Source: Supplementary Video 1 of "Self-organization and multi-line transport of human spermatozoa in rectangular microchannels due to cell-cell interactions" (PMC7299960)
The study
The authors let motile human sperm from healthy donors enter straight rectangular microchannels in a PDMS device and track them at different cell concentrations, to learn how cells behave in confinement and how they affect one another. The channels are 60 µm wide, 100 µm high and 5 mm long, and join two sperm-filled chambers. The device is sealed, so there is no imposed flow, and cells can enter from both ends.

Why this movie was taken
It shows raw swimming in four parallel channels, mid-length. Inverted brightfield, 20× objective, no fluorescent marker. Focus is slightly above the bottom wall: cells on that wall look like dark spots, and cells above the focal plane look bright. By width, the four plain horizontal strips fit the channels; the broader strips between them, with bright specks, would be the material separating them. The cell concentration of this clip is not stated. Printed clock 0.00 to 3.98 s, about 0.02 s per frame (50 fps). Scale bar 100 µm.

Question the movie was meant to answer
Where across the channel width do sperm swim, in which directions, and what happens when cells meet?

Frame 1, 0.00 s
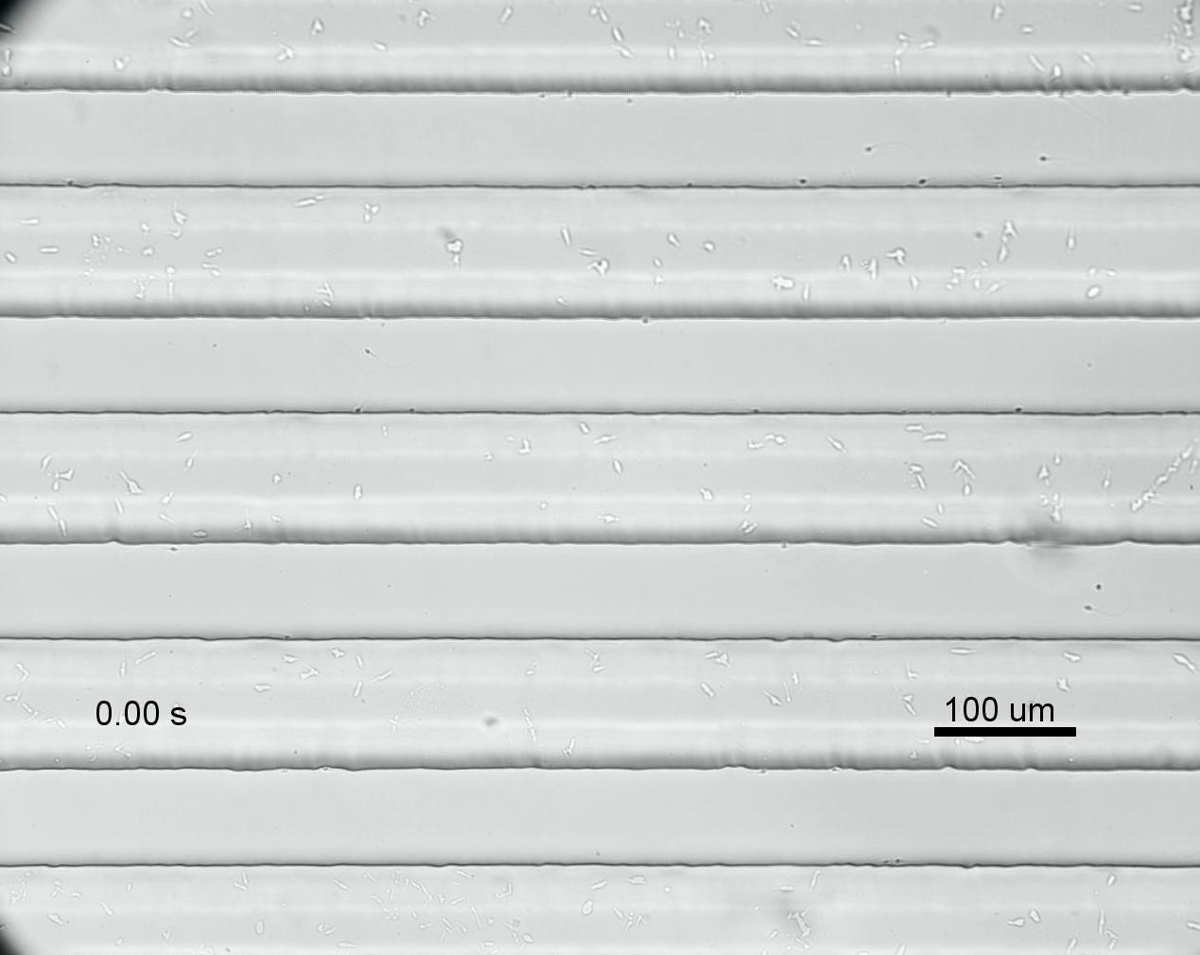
Each human sperm is a self-propelled cell: a head about 5 µm long carries the DNA, and dynein motors, powered by ATP, bend a flagellum of roughly 50 µm that pushes it forward. At this scale viscosity overwhelms inertia, so a cell stops almost at once when its flagellum stops. With no imposed flow in the sealed device, sustained directed travel should come from the cells themselves. In other confined systems, sperm gather at surfaces because they meet a wall, turn along it and keep pushing against it, through contact and hydrodynamic forces. The experiment asks whether that happens here, whether cells travel both ways, and whether meetings deflect them off the wall.

At the start, the channels in view are sparsely populated, with a few small dark heads in each plain strip. Several heads sit against side walls, one of them elongated along its wall, while others lie in the interior. One interior cell in the second channel shows its flagellum trailing obliquely behind the head, so it probably points along the channel and slightly toward a side wall. Most cells seem far enough apart to swim independently, though others may be out of focus in the 100 µm depth. A single frame cannot show who is motile; the bright specks between channels are probably not swimmers.

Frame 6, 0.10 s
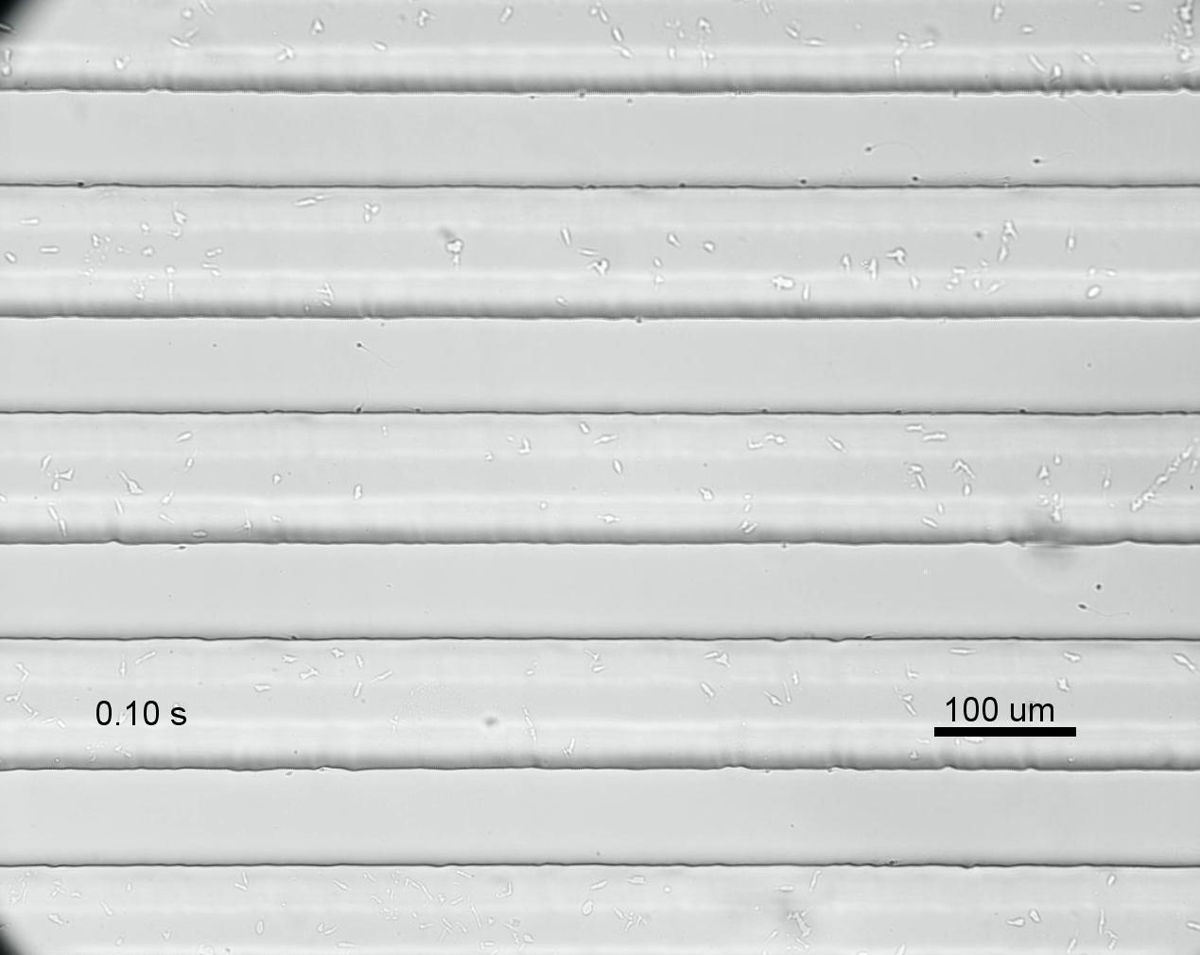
Some sperm are now clearly swimming under their own power, and they travel both ways along the channels, as expected if cells enter from both chambers and no flow carries them. The interior cell in the second channel moves head-first about 7–8 µm in 0.10 s (roughly 75 µm/s), drawing nearer to a side wall. This confirms the heading inferred from its trailing flagellum, whose curvature changes as it advances. Dynein-driven bending probably supplies the thrust, but 0.10 s spans only a beat or two, so head wobble can distort this speed.

Wall-associated cells also progress: in the third channel, heads on both side walls advance about 4–6 µm the opposite way while staying beside the wall. Being at a wall therefore does not stop these cells. Other heads, including one interior cell in the first channel, barely shift, and may be immotile or stuck to a surface. No encounter or wall departure is resolved yet.

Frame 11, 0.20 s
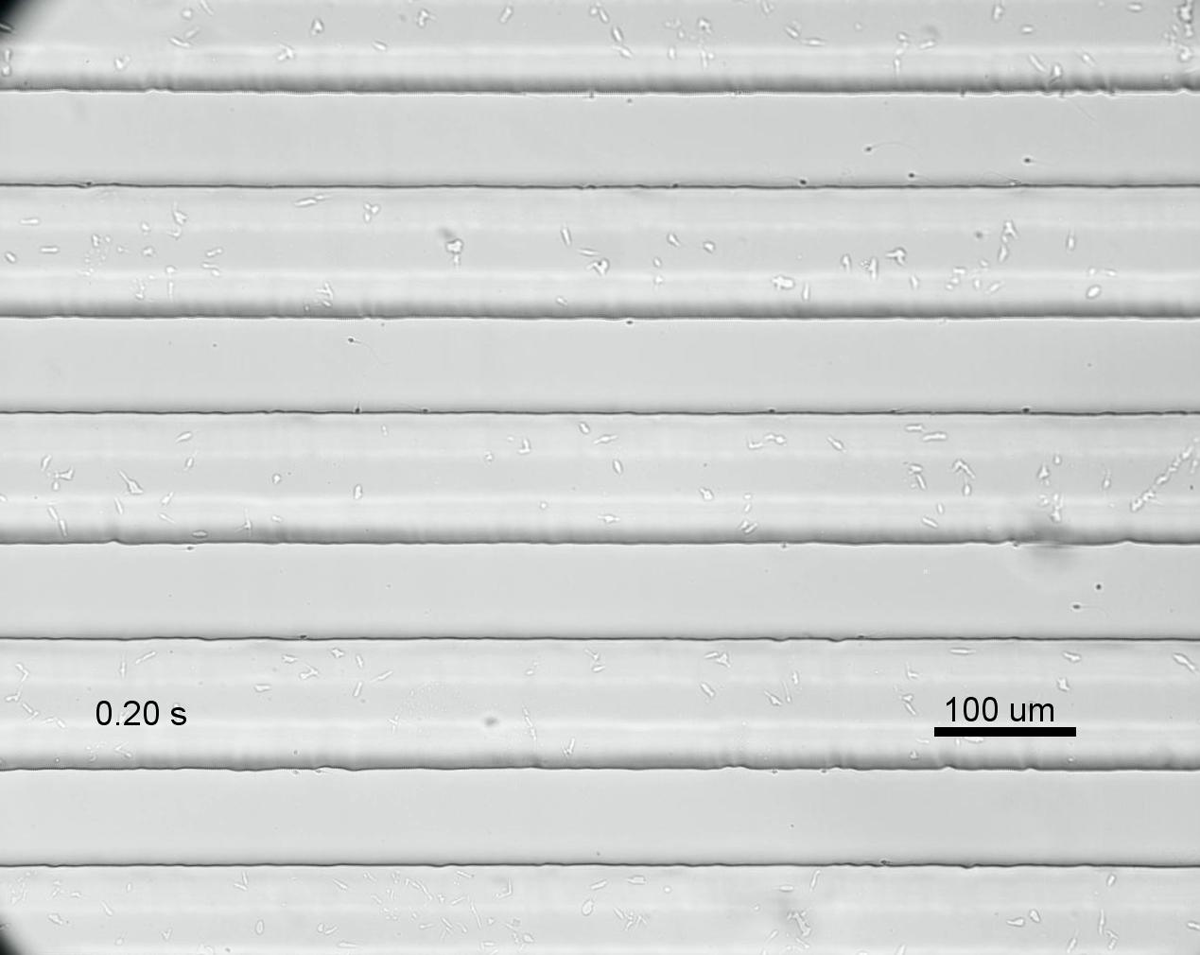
Opposing swimmers now share individual channels, which argues against any bulk drift carrying them. In the third channel, heads at both side walls advance another 6 µm or so, while an interior cell moves about 4–5 µm the other way. In the second, the interior swimmer keeps closing obliquely on its side wall at roughly 60 µm/s. Even a single wall carries traffic both ways: in the fourth channel two pairs of wall swimmers are approaching head-on, one pair now about 16 µm apart and the other about 36 µm, so guidance along a wall is also setting up collisions.

One sperm in the first channel is probably leaving its wall. Its rocking head has gone from about 4 to 8 µm off the wall as it creeps along, with no neighbour in contact; whatever turned it may have happened before the clip.

Another sperm gives a different picture: its head sits at the second channel's other wall with its flagellum reaching into the interior, and the head barely advances. It may be pushing into the wall before turning, or be stuck there; this interval cannot decide. No cells have met yet.

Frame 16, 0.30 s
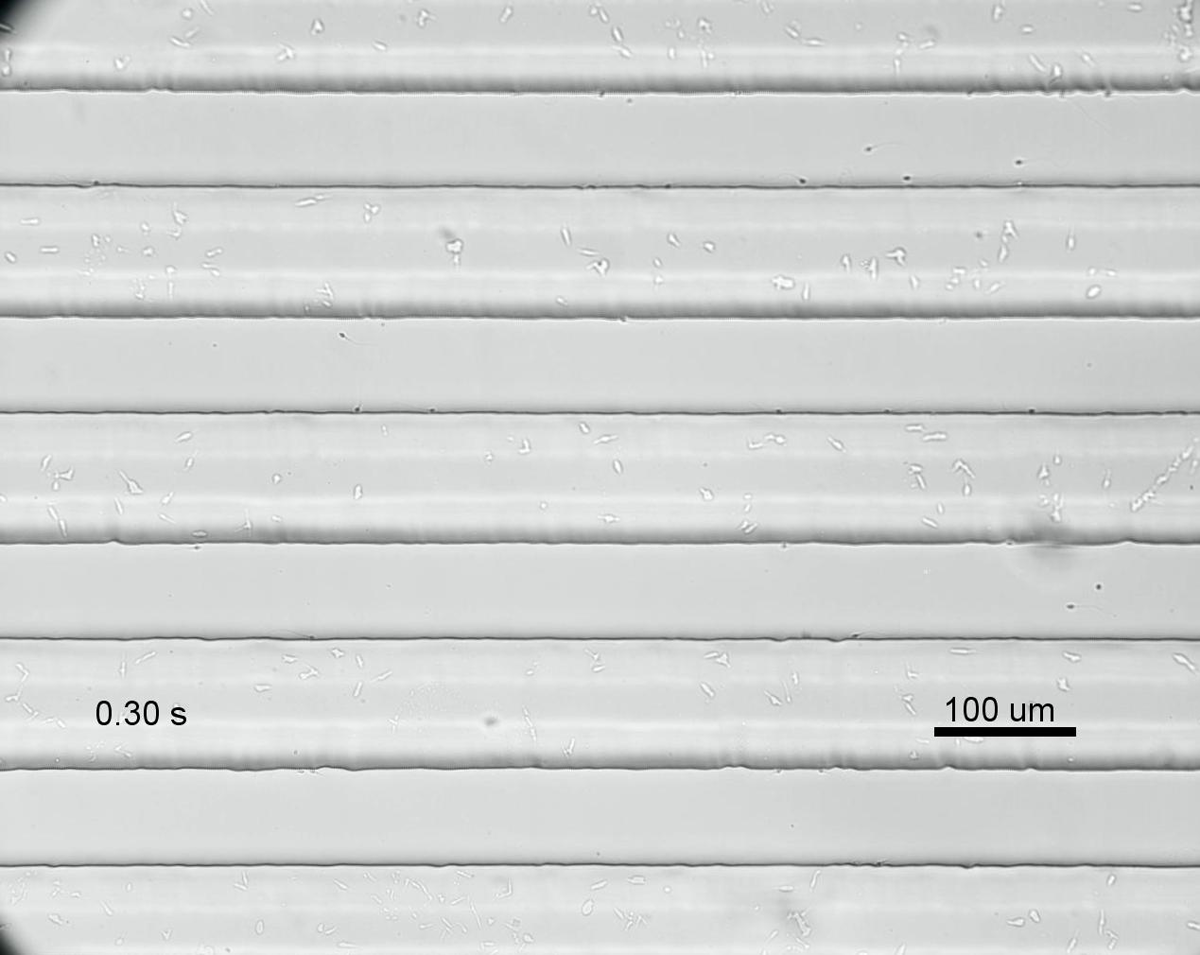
Two sperm following the same wall in opposite directions are about to collide in the fourth channel, because the wall that guides them leaves both on one narrow track. Their heads are now only about 9 µm apart and still at the wall, close enough for each to swim in the other's flow. A second opposing pair on that wall has closed to about 31 µm.

Elsewhere guidance simply continues. In the third channel, the cells on both side walls advance another 4–6 µm in the same direction without leaving the wall, while an interior cell continues about 4 µm the opposite way. The second channel's interior swimmer, its flagellum still trailing behind, covers 7–8 µm and closes to about 13 µm from its side wall. With no visible neighbour deflecting it, its own oblique heading is enough to explain the approach. In the first channel, one interior cell travels about 6 µm along the channel. The one that had begun to lift off its wall swings back about 2 µm, which fits side-to-side rocking of its head better than a return.

The head at the second channel's opposite wall remains in place as a nearby wall cell creeps away. This makes attachment more likely, although a cell pushing straight into the wall could also stall.

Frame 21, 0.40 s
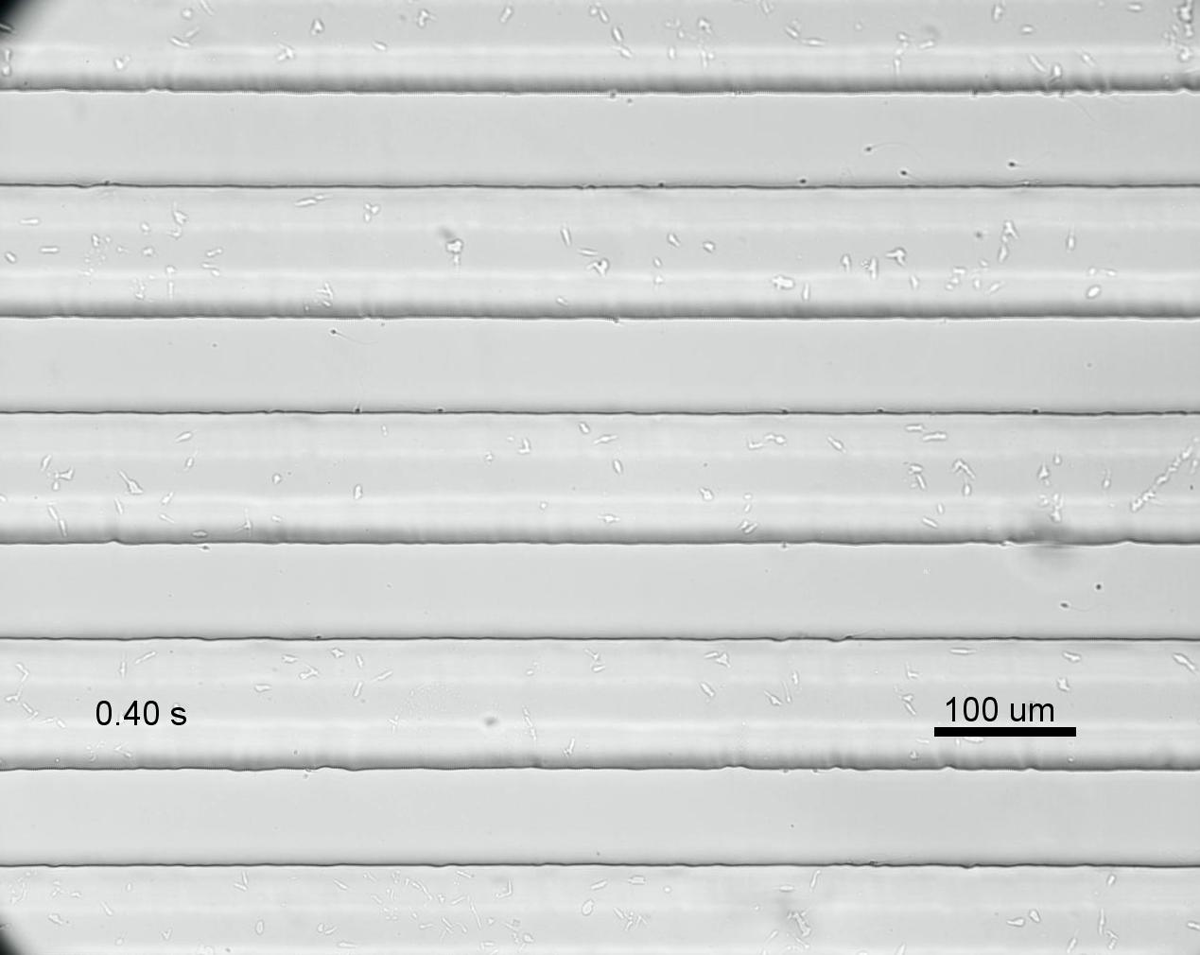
The first collision has now happened, and it pushes one sperm off its wall. In the fourth channel, two wall swimmers meet head-on at about 0.36 s. They cannot occupy the same strip, so one keeps the wall while the other slips past on the interior side, its head now about 4 µm farther in. Steric contact is the simplest cause because the shift begins as the heads meet; flow from the two flagella may add to it. Whether the displaced cell returns to the wall is not yet clear. The second opposing pair on that wall is about 21 µm apart and still closing.

The second channel's interior swimmer advances another 6 µm or so without a neighbour and is now about 11 µm from the side wall. It is not yet visibly turning along it. In other work, sperm gather at boundaries through a combination of hydrodynamic forces and steric repulsion (PMC4876399).

In the third channel, both wall cells move on about 4–6 µm while an interior cell swims about 4 µm the other way. The second channel's stalled head stays fixed, further favouring attachment.

In the first channel, one wall cell is closing on a stationary head lying just off the wall, with roughly 12 µm left between them. They have not met.

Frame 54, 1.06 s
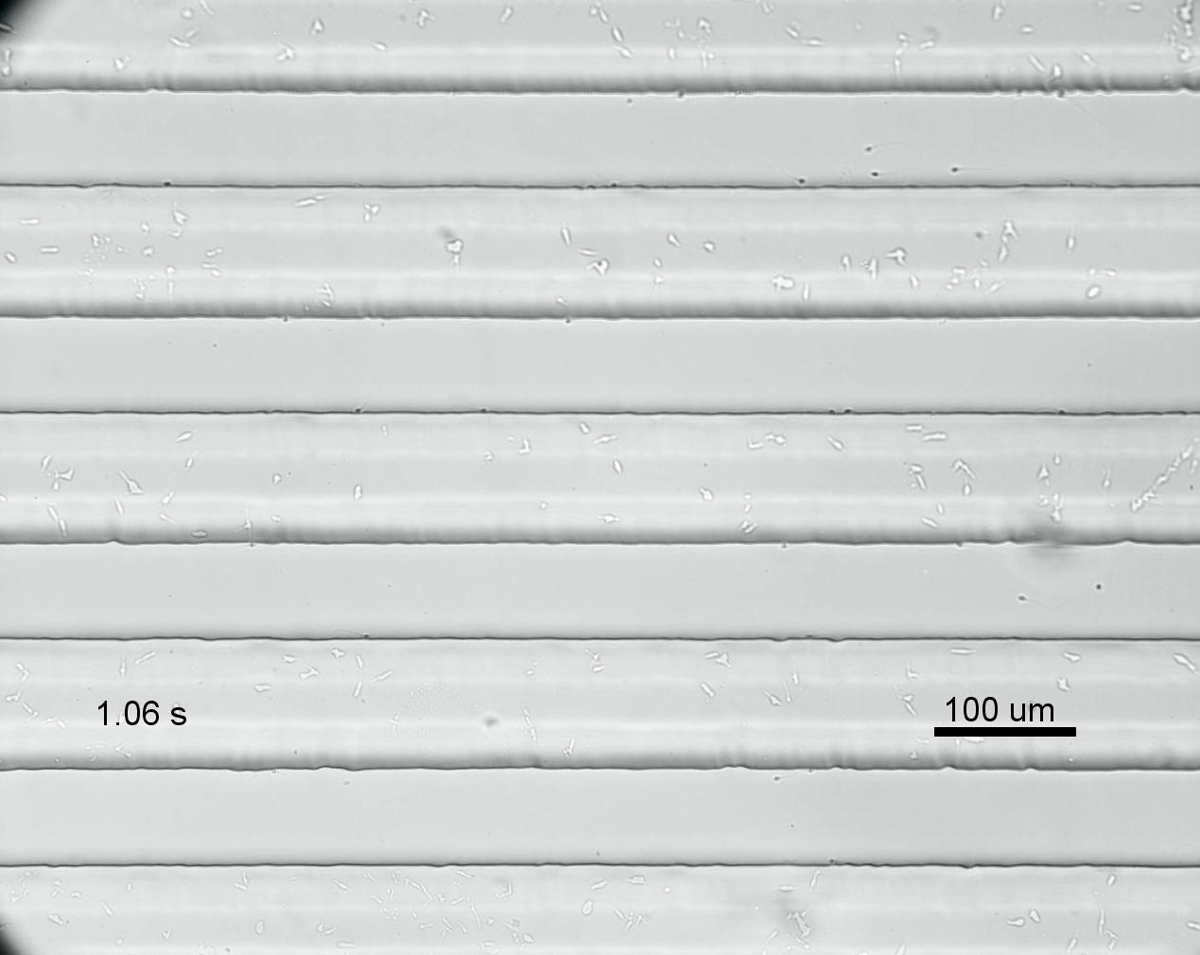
Sperm are now both joining walls and being knocked off them. In the fourth channel, the cell displaced by the first collision does not return: it swims on into the interior and is about 11 µm from the wall. The second opposing pair there meets too. Both heads slow nose to nose at about 0.6–0.7 s, one slides past on the interior side at about 0.78 s, and it then veers away, already about 7 µm from the wall. In each pair the other cell stays at the wall and swims on. Two similar outcomes make deflection by contact likely; after that, the turned cell's own flagellar thrust carries it inward.

The second channel's interior sperm shows the reverse. It meets the side wall at about 0.7 s, does not bounce off, and continues beside it in the same lengthwise direction at roughly 50 µm/s. No neighbour pushed it there. Steric contact probably blocks its motion into the wall while hydrodynamic forces help turn it parallel.

In the third channel, the two established wall cells each travel just over 30 µm without leaving, while an interior cell swims about 30 µm the opposite way. In the first channel, the approaching wall cell slips between the stationary head and the wall at about 0.6 s and carries on at full speed. The second channel's stalled head still has not advanced.

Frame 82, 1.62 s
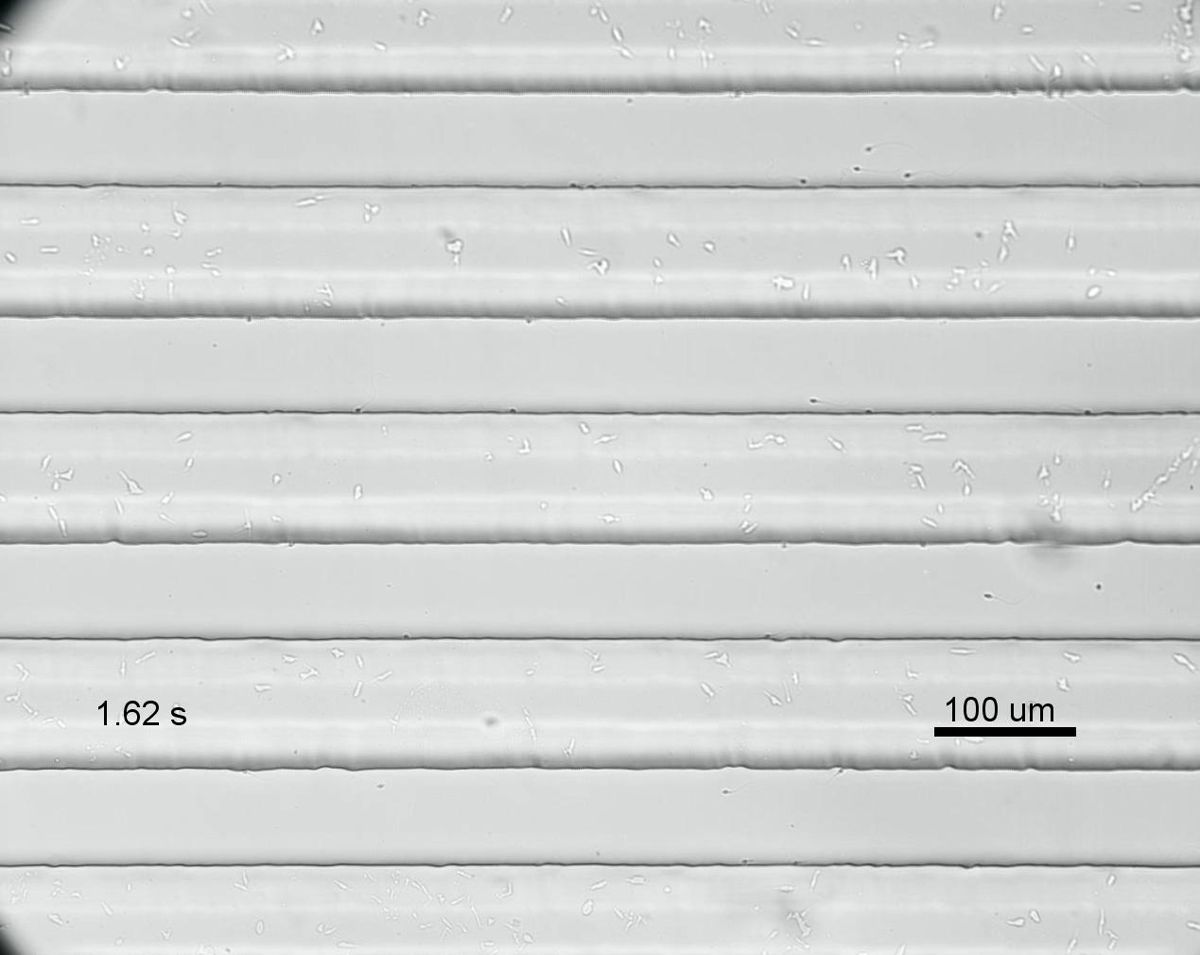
A third head-on meeting drives a sperm off its wall, now in the second channel opposite the wall the interior swimmer joined. Two cells following that wall in opposite directions close from about 11 µm apart, meet at about 1.15–1.3 s and pass, one climbing over the other on the interior side. The outer cell then peels away and is about 9 µm from the wall, swimming lengthwise. The other never leaves and advances about 27 µm. The turn begins during contact, so steric deflection is the likely cause, with flagellar flow possibly helping.

In the first channel, opposing wall cells also meet at about 1.25–1.4 s. They linger together and pass with both still at or near the wall, so a meeting need not cause an immediate departure. The fourth channel's two displaced sperm keep moving inward, to about 13 and 17 µm from the wall.

Undisturbed guidance holds. Both wall cells in the third channel travel another 27 µm or so at about 50 µm/s, and its interior swimmer covers about 24 µm the other way. In the first channel, an interior cell travels about 34 µm while drifting closer to a side wall, perhaps another capture beginning. Several heads remain fixed, which favours attachment or immotility.

